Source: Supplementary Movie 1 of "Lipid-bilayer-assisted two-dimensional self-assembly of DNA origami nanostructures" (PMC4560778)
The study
The authors place DNA origami, nanostructures folded from M13mp18 viral DNA with short staple strands, on a mica-supported bilayer of the zwitterionic lipid DOPC, and study how the units arrange and behave there by high-speed atomic force microscopy (AFM). This is a cell-free system.

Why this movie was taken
It follows cross-shaped origami units whose four arms have blunt ends, so that neighbouring units can connect by reversible stacking. The buffer is 20 mM Tris-HCl (pH 7.6), 10 mM MgCl2 and 1 mM EDTA. There is one panel and no fluorescent label: it is an AFM scan in grey levels, where brighter normally means higher. The grid-like patches are lattices of cross-shaped units, about 2 nm above the bilayer; the flat darker area is the bilayer surface. The field is 1,600 × 1,200 nm, scanned at 0.2 frames per second (one frame every 5 s); the printed clock runs from 0 to 345 s. Playback is ten times faster than real time.

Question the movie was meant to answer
What, if anything, happens over several minutes to the lattices, their edges, the gaps between them and individual units on the bilayer?

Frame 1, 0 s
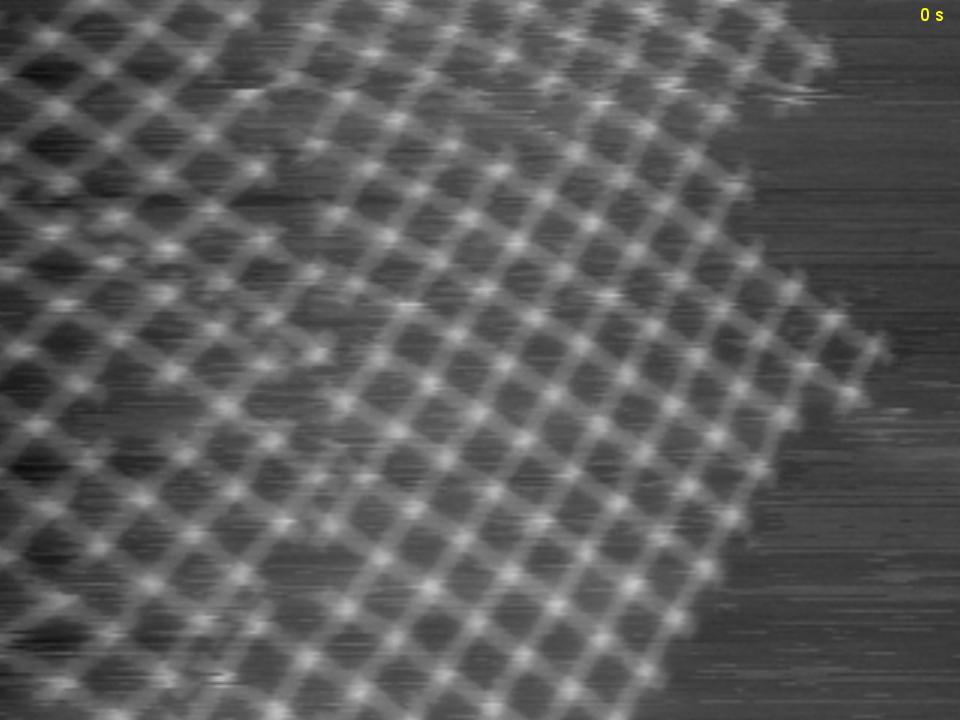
The system is a two-dimensional crystal built from DNA alone. Each cross-shaped origami unit is held on the DOPC bilayer by electrostatic attraction, with Mg2+ probably bridging DNA phosphates and the zwitterionic lipid headgroups. That hold is loose enough for units to slide in the plane. Where the blunt arm ends of two units meet, their terminal base pairs stack. Each contact is weak and reversible, but a unit inside the lattice has up to four neighbours, while one at an edge or corner has fewer and should leave more easily. The experiment asks whether such lattices keep exchanging, repositioning and gaining units once formed.

At the start, assembly is already well advanced. Units tile most of the field, their raised centres about 90 nm apart and their arms enclosing open windows. A large ordered domain meets a second, differently oriented one along a disordered seam, suggesting that separately grown lattices collided, although scan distortion may exaggerate the mismatch. Enlarged openings along the seam and within the lattices mark missing units. The free edge is stepped, with a narrow projecting corner and a deep notch. Short streaks on the bare bilayer beyond it are probably unbound units moving too fast for the scan to resolve, though tip noise could contribute. One frame cannot show exchange.

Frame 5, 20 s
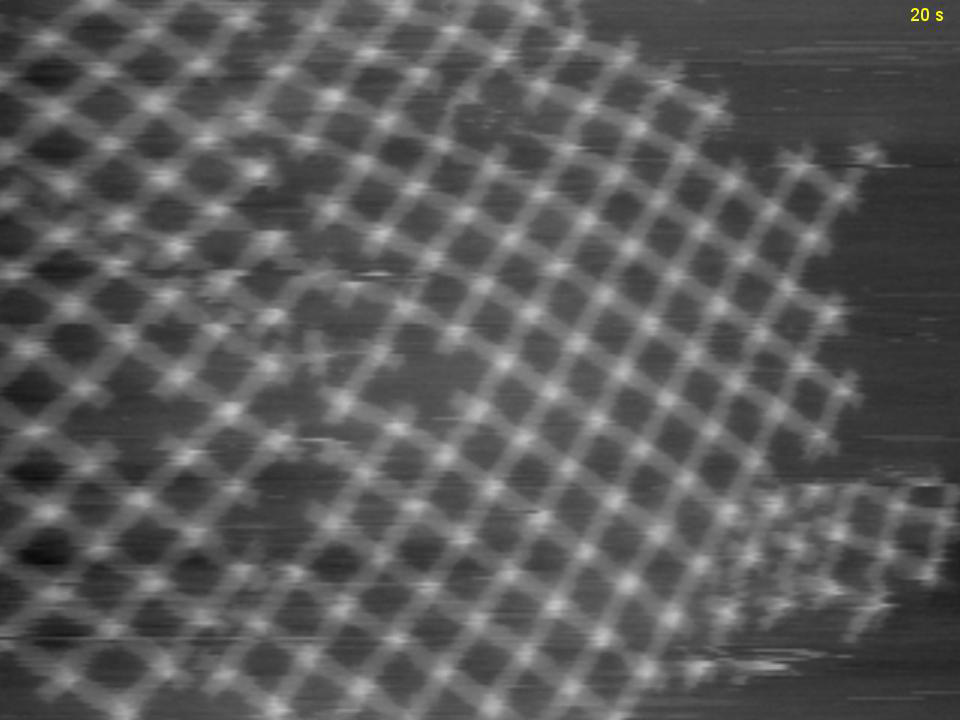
The lattice is now visibly exchanging units and capturing preformed pieces. At the upper free edge, the projecting corner breaks away between 5 and 10 s, while several units fill the neighbouring step in register. Some may be the same units re-docking, but the scan is too slow to track them. Lower down, a unit settles beside the narrow tip by 5 s and stays, whereas the tip's outermost unit is gone by 15 s. Stacking contacts thus form and break within seconds.

A separate cluster reaches the straight edge by 5 s. It changes shape and position from scan to scan, and by 20 s its outer units form a small, differently oriented grid. Its blurred junction suggests mismatched units still shifting, rather than fully stacked.

Near the seam, a unit with four neighbours disappears between 15 and 20 s, leaving a single vacancy in otherwise unmoved lattice. Interior units can therefore escape too, although tip forces may help dislodge them.

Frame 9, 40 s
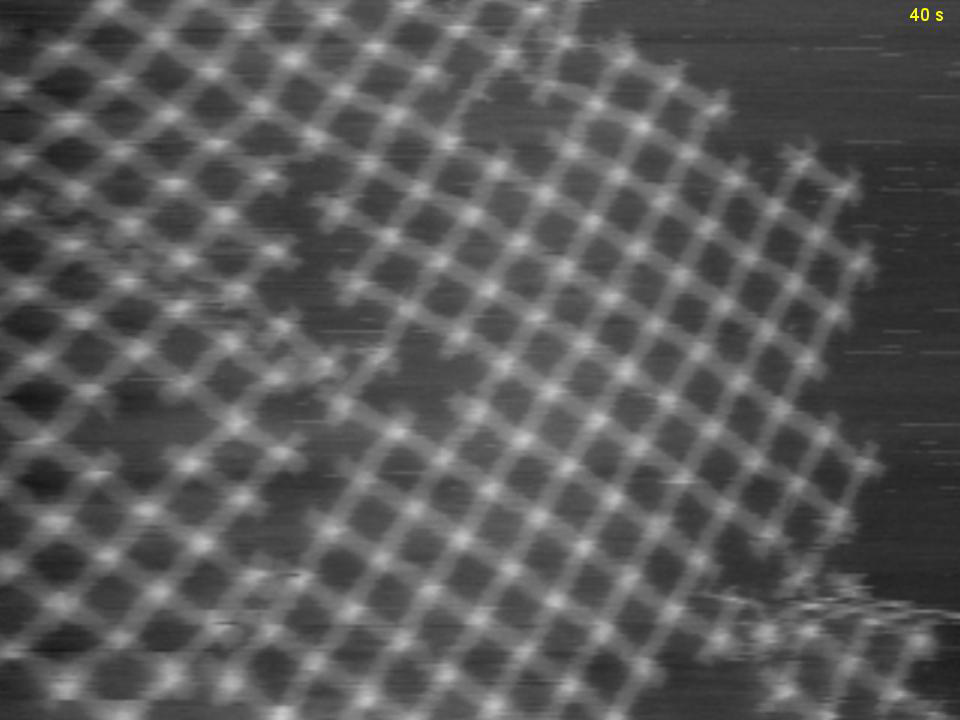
The lattice edge is turning a poorly docked mass into ordered crystal. The mismatched cluster stays jammed against the edge from 20 to 35 s, its outer grid shifting and its junction blurred. By 35 s its free side is breaking up. Within the next scan, a block of about five units sits cleanly in register with the main lattice where the jumble had been, while the remaining units form a streaked, still mobile group lower along the edge. Probably some units let go, slid or rotated, and restacked in the better-bonded orientation, though fresh units from the bilayer could also have filled the site.

Elsewhere, the edge keeps trading units. The two-unit tip is gone as a distinct feature by 25 s, the upper corner loses its outermost unit by 30 s, and one unit docks in the neighbouring step and stays.

The seam also rearranges, losing loosely held units to leave a clear gap, while a short chain still bridges the domains below. Two interior vacancies persist. The one-unit hole that opened near the seam by 20 s stays empty, its four neighbours still pointing free arms into it. A second vacancy near the upper edge spans two sites, one empty and the other crossed only by a thin, curved arm, probably a damaged or barely stacked unit.

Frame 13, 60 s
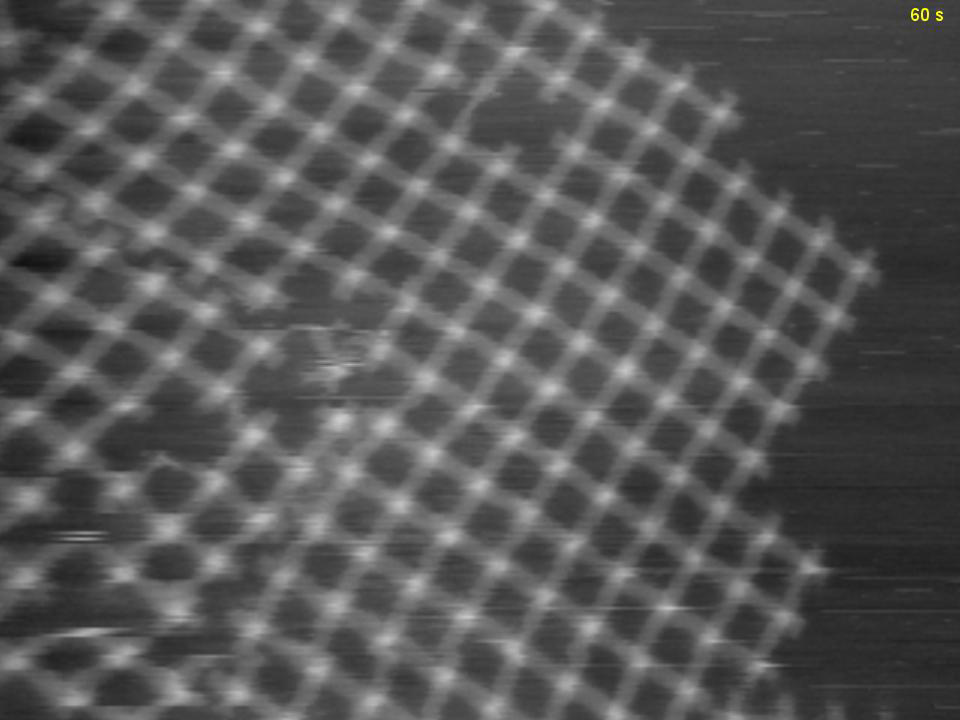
The lattice is reshaping itself by losing exposed units and filling better-bonded sites. The one-unit hole near the seam, open since 20 s, is filled by a normal cross between 40 and 45 s and stays filled. It lay one row from the loose seam, so a mobile unit there could have entered past a neighbour that briefly let go. At the upper corner, the two protruding units leave one after the other by about 55 s, leaving a nearly straight facet. The outer units of the recently docked block are also gone by 50 s, so sitting in register does not make a position permanent. Just below, units fill the recess between the main lattice and the mobile cluster, extending the ordered grid.

Between 55 and 60 s the left-hand domain moves as a body. Its middle part slides about 50 nm, roughly half a unit, toward the main lattice, and its upper part about 20 nm, while the main lattice hardly moves. The upper seam gap largely closes and rows there run almost continuously between the domains, with a streaked unit still moving in an open pocket. The lower-left grid breaks up in the same scan, as if that part could not follow smoothly; strain at the mismatched boundary or tip forces may contribute. The two-site vacancy near the upper edge persists.

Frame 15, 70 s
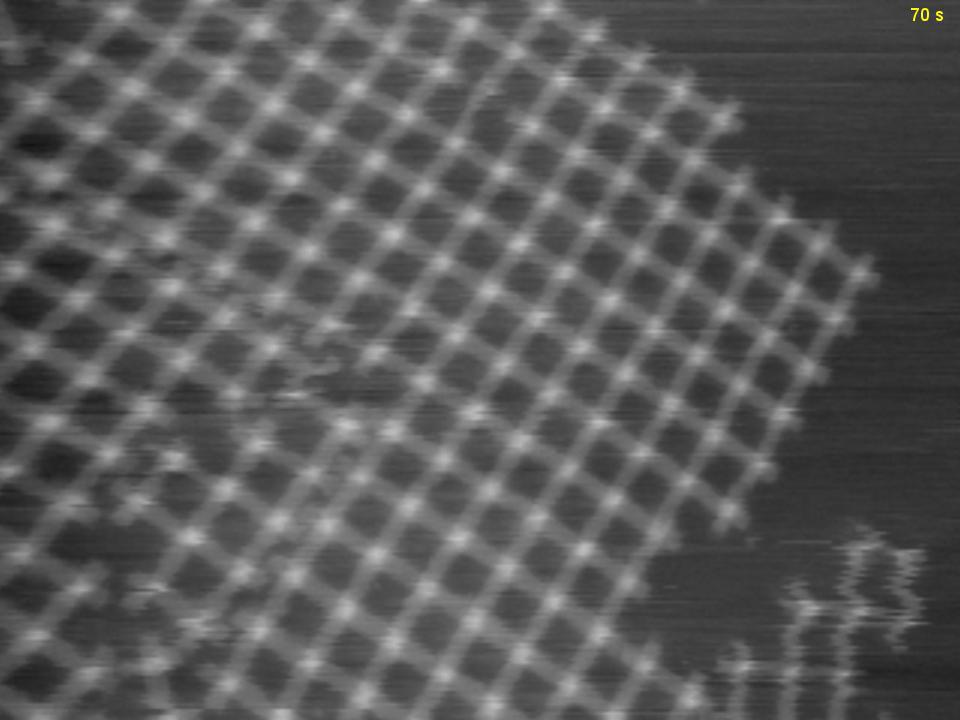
The lattice now loses a large piece at one place while healing defects elsewhere. At the lower free edge, a corner of roughly eight to ten units is still in place at 65 s, beside a streaked, fast-moving object. By 70 s it has gone, leaving a deep recess. A cluster of similar size lies just outside, rotated relative to the lattice, its arms jagged because it wobbles during the scan. It is probably the same corner, released whole: internal stacking would hold it together while the boundary contacts failed. An arriving cluster is an alternative, and the tip may have helped.

The two-site vacancy near the upper edge is half repaired. Its empty site is still open at 65 s and holds a normal, bright-centred cross by 70 s, where a unit can regain contacts on most sides. The adjoining site still contains only the thin, curved arm.

The left-hand domain completes its turn. Its rows met those of the main lattice at about 7 to 9° until 55 s, but by 65 s the middle and upper parts lie within about 2 to 3° of them, and the broken lower-left grid has begun to line up too. By 70 s units partly fill the pocket beside it. So a whole crystal slid and rotated on the bilayer within about 10 s, leaving the seam a small offset rather than a large misfit.

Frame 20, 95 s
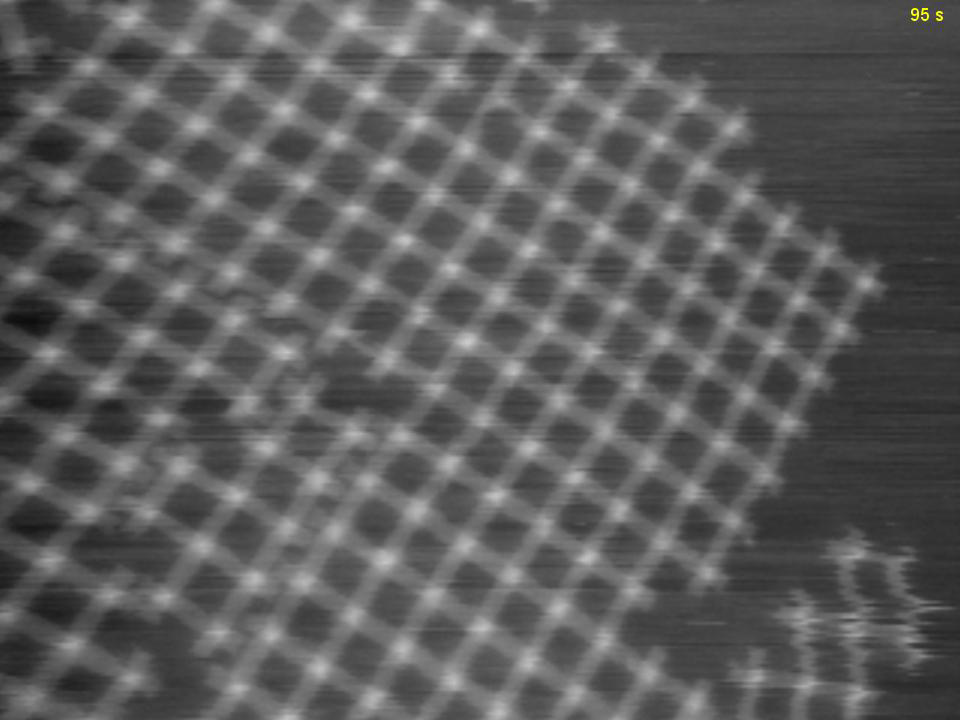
The lattice is now in a quieter phase, trading single units while its framework holds. At the recess left by the lost corner, a unit docks by 85 s, lengthening the edge row by one, and stays. This inner-corner site probably offers two stacking contacts instead of one. The upper edge loses at least one unit by 95 s, so growth and loss run side by side.

The rotated cluster outside the recess keeps wobbling but stays whole and near the lattice, so its internal stacking outlasts its detachment, and it has not rotated back into register.

Along the seam, a unit streaking in the central pocket until 80 s is gone by 85 s, while a clear unit sits at the pocket's rim, possibly the same one docked. Farther down, a loose unit settles into a bridging row, but the partly filled pocket below reopens.

The cross that filled half of the upper-edge vacancy at 70 s stays put as an ordinary member of the lattice. The adjoining site keeps its thin, curved arm without a bright centre, even though its neighbours are in place. That persistence suggests a damaged or partly stacked unit that blocks the site rather than one passing through.

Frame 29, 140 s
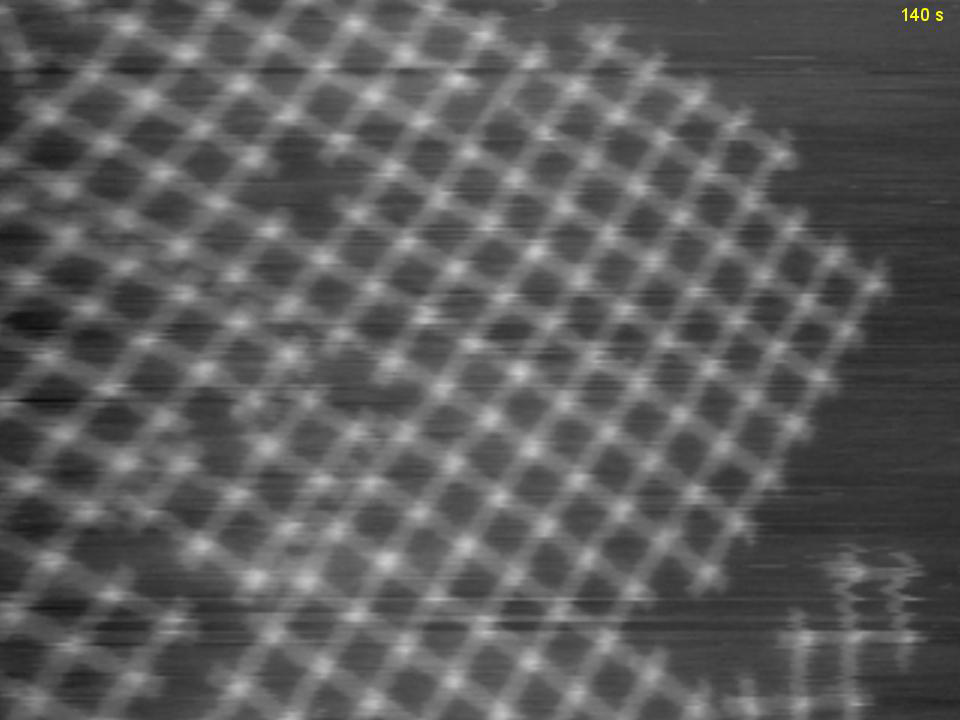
The lattice is still exchanging units, and this interval shows both its interior and the seam opening while its edge fills. A fully surrounded unit left the upper-left lattice between 100 and 110 s, with a streak at its site at 105 s, and the one-unit hole remains open at 140 s. With every neighbour still in place, losing it means up to four stacking contacts failed close together, a rarer step than shedding an edge unit unless the tip helped.

At the upper edge, a unit perches on the step at 110 s. By 115 s that site is empty and the neighbouring inner corner is filled, and it stays so. The same unit may have slid to a site with more contacts, or a second unit may have docked.

Along the lower seam, the chain bridging the domains breaks by 120 s. One unit is lost, while another probably switches sides, closing a window on the lower-left domain; a bare channel now separates the pieces.

The rotated cluster wobbles but keeps its units, and the curved arm still occupies its site near the upper edge.

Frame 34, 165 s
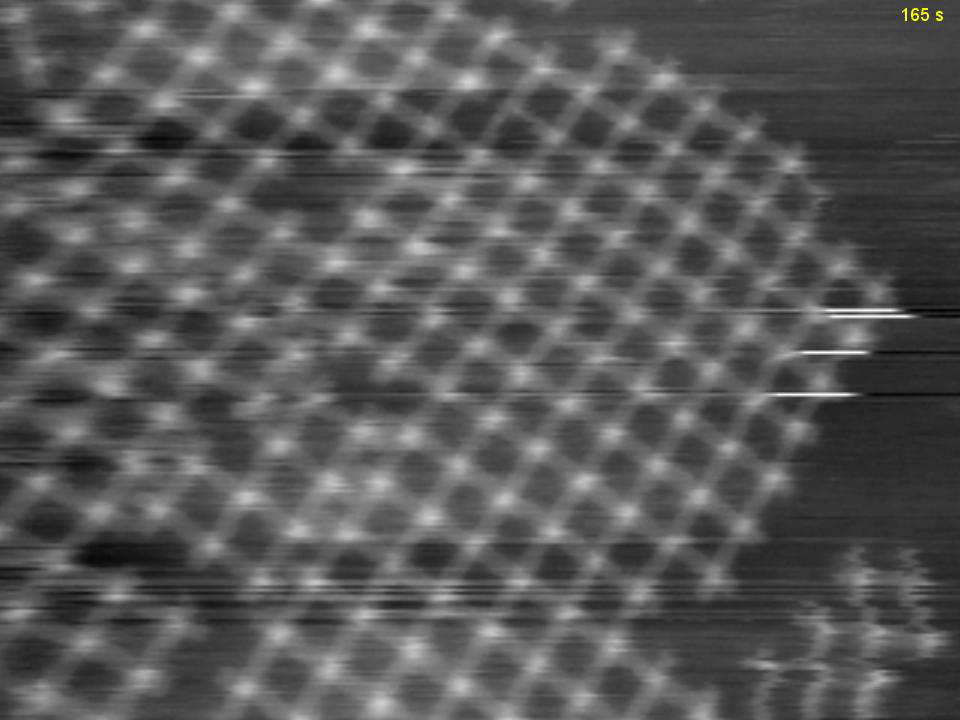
The lattice mostly holds its framework over this interval. Both its interior hole and the seam pocket remain open, so no unit has settled stably into either. Much of the softer contrast after 150 s comes from less stable tip tracking, and I would not count it as lattice breakdown.

One likely capture attempt is under way at the upper-right step: from 155 s a thin, arm-like piece projects into the previously empty inner corner and is still there at 165 s. It lacks a clear bright-centred cross, so it is probably a loosely held or incomplete unit rather than one fully stacked.

Across the bare channel, the exposed corner of the lower-left domain streaks at 145 s, appears displaced at 150 s, then is a distinct unit again by 160 s. It probably swings on its few remaining contacts, though tip forces could move it.

The detached cluster turns and distorts more strongly by 165 s, yet remains together without rejoining the lattice.

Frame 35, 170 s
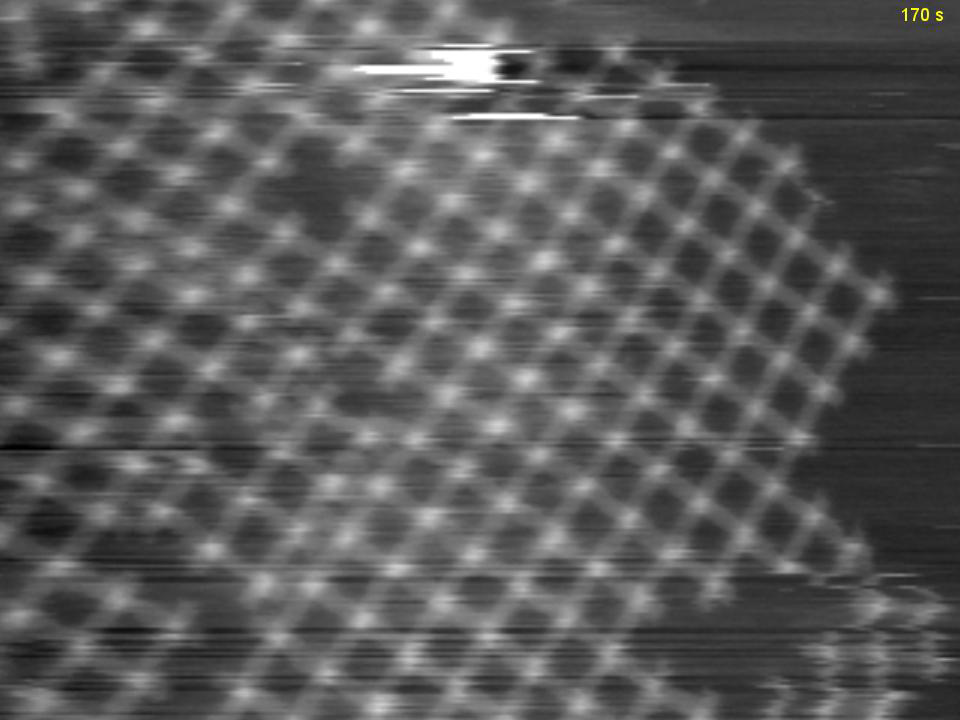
The lattice regains part of its lost corner. At the recess opened at 70 s, about three or four units have joined the edge between these scans, their arms continuing the existing rows and closing new windows. Most sit in register, and only the outermost margin streaks, as if still loosely held. Several sites filling within 5 s suggests a small preformed piece docked together, though separate units in quick succession would look the same.

The rotated cluster seems to have moved roughly 50 nm away from this edge, yet its visible arrangement is largely unchanged. The new units therefore probably came mainly from the bilayer beyond, although the cluster could have shed units from outside the field. Its displacement as a body supports whole pieces sliding on DOPC.

The interior hole, seam pocket and loose arm at the upper-right step persist. A very tall, brief signal now hides part of the upper lattice, perhaps debris or an aggregate meeting the tip, so unit loss there cannot be judged.

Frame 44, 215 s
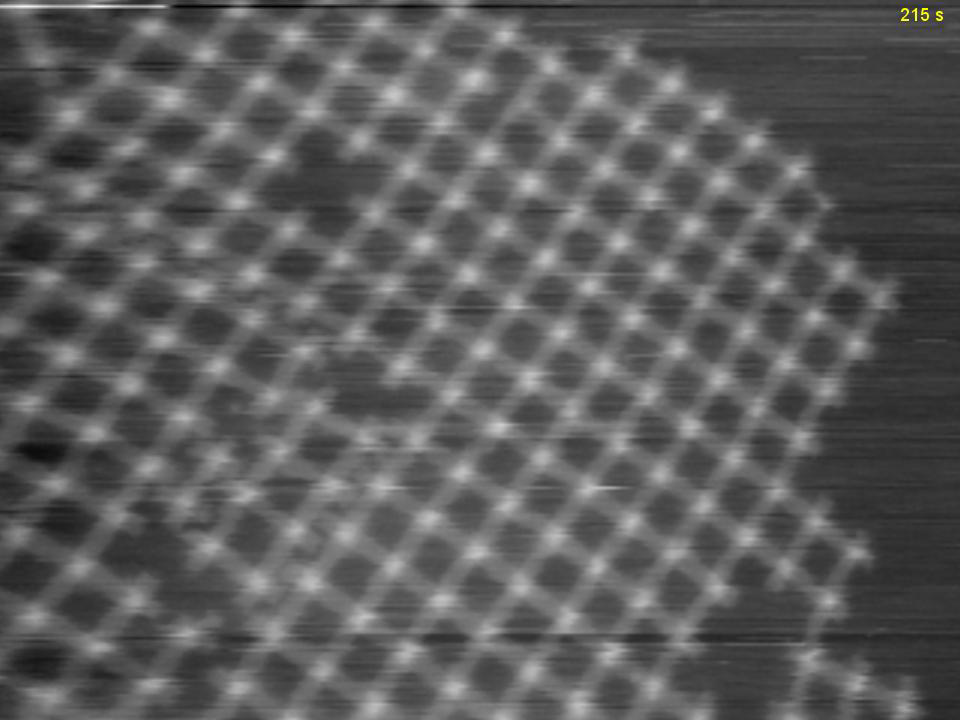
The detached cluster is now docking and undocking as a single body. By 180 s it has slid almost out of view, while the reassembled corner has gained at least one unit at its tip. At 185 s the cluster is back and joined to that tip through what looks like one unit, and it is still joined at 195 s. By 200 s a gap separates them, by 205 to 210 s the cluster is nearly out of view again, and at 215 s it is reconnected. One stacking contact probably captures it, holds for about 10 s, then lets go. If this is the same cluster, it has also rotated: its rows stood about 35° off the lattice's at 160 s but only about 10° off when docked. The contact may act as a hinge while the piece searches for a fuller fit.

Across the seam, lower-left rows increasingly run into those above, clearest from 200 s, although steadier tip tracking helps. The neighbouring pocket stays open, bordered by fragmentary arms. The upper lattice hidden at 170 s is intact, and the interior hole, central seam pocket and loose arm persist.

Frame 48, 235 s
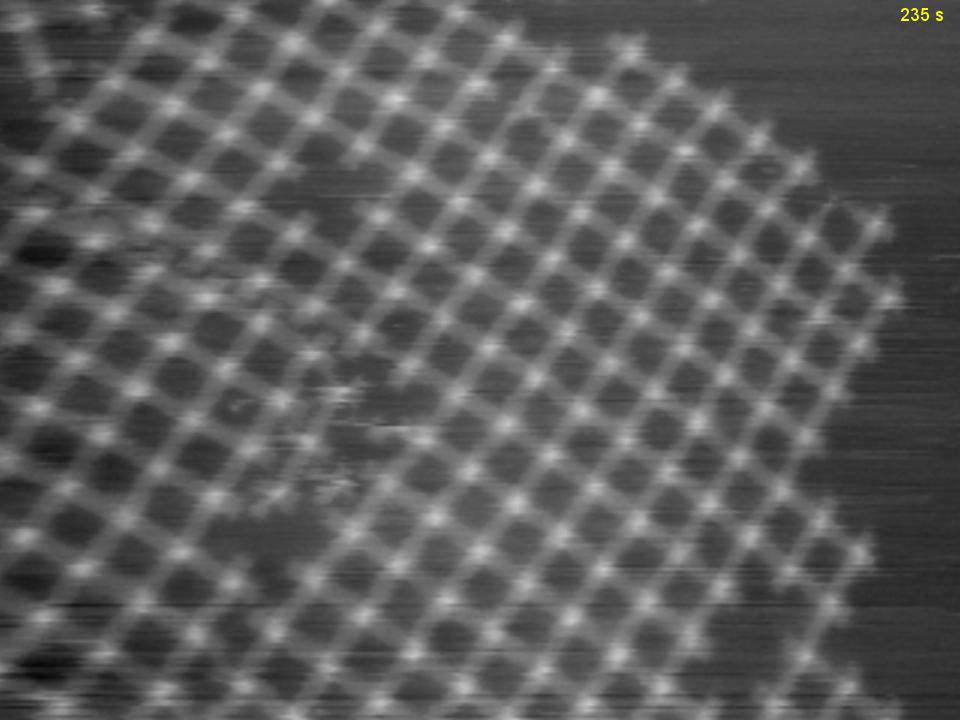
The lower-left domain has rebuilt its border as coherent crystal, shifting the defect rather than removing it. The seam streaks and loses definition at 220 s; by 225 s the domain's rows extend straight across the former lower pocket. A new, larger opening lies just beyond, on the main-lattice side, where units sat at 215 s, and it stays open to 235 s. The body of the domain moves by less than about 10 nm and does not turn measurably meanwhile, so units along the border probably changed partners, leaving one crystal for the other; fresh units could also have docked. Fragmentary, streaking units and the older central pocket still occupy the boundary above, so the domains are almost aligned but not fused.

At the outer edge, the captured cluster stays attached from 215 s. Between 220 and 225 s it swings by a further 10 to 15° within one scan, and its rows then continue those of the lattice. This supports the hinge idea: one contact can hold a piece while it rotates into register.

A mobile unit streaks beside the upper-right corner at 225 s; by 230 s a unit, possibly the same one, sits just beyond the loose-arm site and stays. The loose-arm site itself remains incomplete, and the interior hole stays open.

